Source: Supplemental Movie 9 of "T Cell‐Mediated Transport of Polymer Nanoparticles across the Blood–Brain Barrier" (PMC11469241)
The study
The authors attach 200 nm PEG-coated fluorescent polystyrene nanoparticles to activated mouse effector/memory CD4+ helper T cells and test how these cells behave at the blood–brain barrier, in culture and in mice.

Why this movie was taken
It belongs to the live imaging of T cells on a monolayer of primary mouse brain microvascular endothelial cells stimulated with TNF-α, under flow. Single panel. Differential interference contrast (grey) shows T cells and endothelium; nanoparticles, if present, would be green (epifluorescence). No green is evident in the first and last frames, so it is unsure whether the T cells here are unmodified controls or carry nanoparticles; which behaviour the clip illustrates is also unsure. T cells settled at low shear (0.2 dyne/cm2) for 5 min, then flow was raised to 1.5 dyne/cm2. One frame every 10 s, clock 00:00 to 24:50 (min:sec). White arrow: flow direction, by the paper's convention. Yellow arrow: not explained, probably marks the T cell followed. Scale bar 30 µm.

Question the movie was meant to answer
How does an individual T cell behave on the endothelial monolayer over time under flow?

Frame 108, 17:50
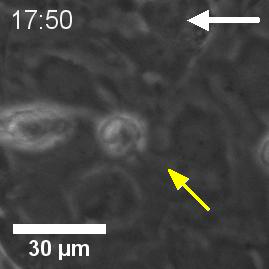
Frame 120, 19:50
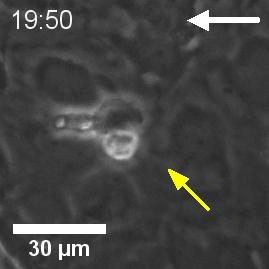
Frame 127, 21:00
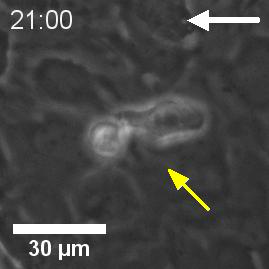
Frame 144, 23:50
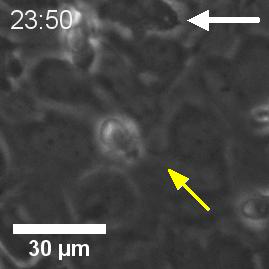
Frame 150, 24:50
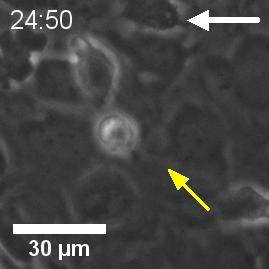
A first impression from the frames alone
A small dark dot stays fixed in the sheet while the marked T cell wobbles beside it. In the close-ups a compact dark dot, roughly 1–2 µm, sits just outside the bright body at 18:20, 19:00, 21:50, 22:40, 23:20 and 24:50. It stays in nearly the same place relative to the endothelium while the cell shifts several micrometres and changes thickness. It lies very close to where this cell's narrow tip ended at 06:10–06:20. The notes treat the cell as a ball on diffuse integrin contacts; a small foot inserted at the junction could explain how a nearly round cell resists flow for about 15 min and keeps returning. This is inference: dark contrast could also be a pre-existing junctional pit, and a dark streak was already near this point in the first frames.

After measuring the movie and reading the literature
Faint dark dot beside one probing T cell
Beside one T cell probing a layer of brain-vessel cells, a faint dark spot about 1.5 µm wide keeps reappearing in nearly the same place, but it is no darker than the layer's ordinary texture, and nothing in the movie shows that it is a foot holding the cell.

When a T cell stalls on brain endothelium under flow, does something pin it in place? The first reader saw a small dark dot stay put while the marked cell wobbled, and proposed a foot inserted at a junction. The decisive tests, a membrane label with depth sections and further stalled cells, cannot be run here. What follows concerns one dot beside one cell.

The dot exists. It is about 1.5 µm across and detectable in 33 of 45 frames from 17:30 to the end, returning after the cell spreads over it. It is not a ring around the cell: its sector is the darkest of 24 in 15 of 16 clear frames. Four spaced frames place it within about 0.9 µm, but over 16 it is only modestly steadier than the cell; it follows the endothelium in x and shows no clear allegiance in y.

It was not simply there beforehand. After drift correction the site was bright until the cell covered it at about 08:30. That favours something new. But a junctional streak at least as dark lay 3–4 µm away, the site was almost wholly hidden for nine minutes, and the late dot ends a dark line in the sheet. The contrast is ordinary: a few grey levels below plain endothelium, where 66% of random cell-sized rings contain a spot of depth six or more. None of four other movies repeats it; in movie 7 a dark spot preceded the stalled cell.

As for anchoring, the cell was already held here from about 09:40. Once the dot is visible the cell wanders less, which fits a tether, but its step size is unchanged and the comparison is confounded. The dot also appears as the cell shifts about 5.5 µm downstream, which fits a tether left upstream or plain uncovering.

The source paper shows this cell in Figure S10 left: a control, probing on the luminal side, a class holding 4% of 278 control cells. Probing means stationary while sending out protrusions. The lens was phase-contrast, so halos are expected. The same laboratory showed that these T cells insert many protrusions into this endothelium, with tricellular junctions as crossing sites (PMC8121105); micron-scale probing feet are reviewed with lifetimes near 20 s (PMC4657048). Only minutes-long persistence would be new.

I favour an endothelial junction feature (about 55%), then a known kind of protrusion (32%), then optics (13%). The dot is seen; its identity and any holding role are untested.

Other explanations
1) Small T-cell protrusion at, in or under the junction (about 32%). FOR: new darkness at a formerly bright site; it does not form a ring (15 of 16 frames); extensions of the cell emerge there around frames 134 and 143-144; the same cell makes other protrusions of similar darkness at frames 73, 83-84 and 95; it lies on the upstream side, where a tether would; the cell wanders less after the dot appears (SD 4.0/3.7 px, n=25) than before (5.7/7.0 px, n=46); the same laboratory's electron microscopy shows inserted protrusions. AGAINST: the median step is unchanged (1.06 against 1.11 µm); the 'after' sample is thinned by a second cell and the 'before' window includes drift; the cell was already held here from about 09:40, with the site hidden; the paper calls this cell luminal probing; its other dark protrusions last only one or two frames. Anchoring itself is untested.
2) Optical fringe, gap between halos, or compression (about 13%). FOR: frames 125-129 show a streak between two bright cells, and the dot always abuts the halo. AGAINST: the sector test and the landmark correlation in x.
3) The same dot present unchanged before arrival: not supported, the site was bright in every scored pre-arrival frame.
4) Nanoparticle cluster: not supported, Figure S10 identifies a control cell.

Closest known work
PMC8121105 (opened at search passages) is nearest: same laboratory, same mouse brain endothelium, CD4 effector/memory T cells, flow, phase imaging plus serial block-face electron microscopy. T cells send numerous protrusions into and across the sheet before the nucleus crosses, and tricellular junctions are crossing sites. Same: cell type, system and the proposed inserted protrusion. Differs: IL-1beta instead of TNF-alpha. Left as possibly new: only one protrusion persisting for minutes as a tether, which the passages read do not describe and this movie does not establish.
PMC4657048 (opened at search passages): review of micron-scale T-cell invadosome-like protrusions into endothelium, 0.2-1 µm deep, lifetime about 20 s. Same: micron-scale probing foot. Differs: turnover in seconds, in clusters beneath the cell.
PMC8437435 (not opened; abstract opening): endothelial junctional membrane protrusions as neutrophil crossing hotspots, relevant to the endothelial reading.

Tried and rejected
Phase-correlation drift gave mixed results because moving cells entered the windows; template matching replaced it, and pre-arrival frames with landmark match below 0.75 were skipped. Position statistics use 16 of the 33 detections, because spreading cells shift the minimum. Counting dark spots in other movies was too sensitive to texture to identify a matching dot. The confinement comparison is reported but not relied on. No duplicated frames.

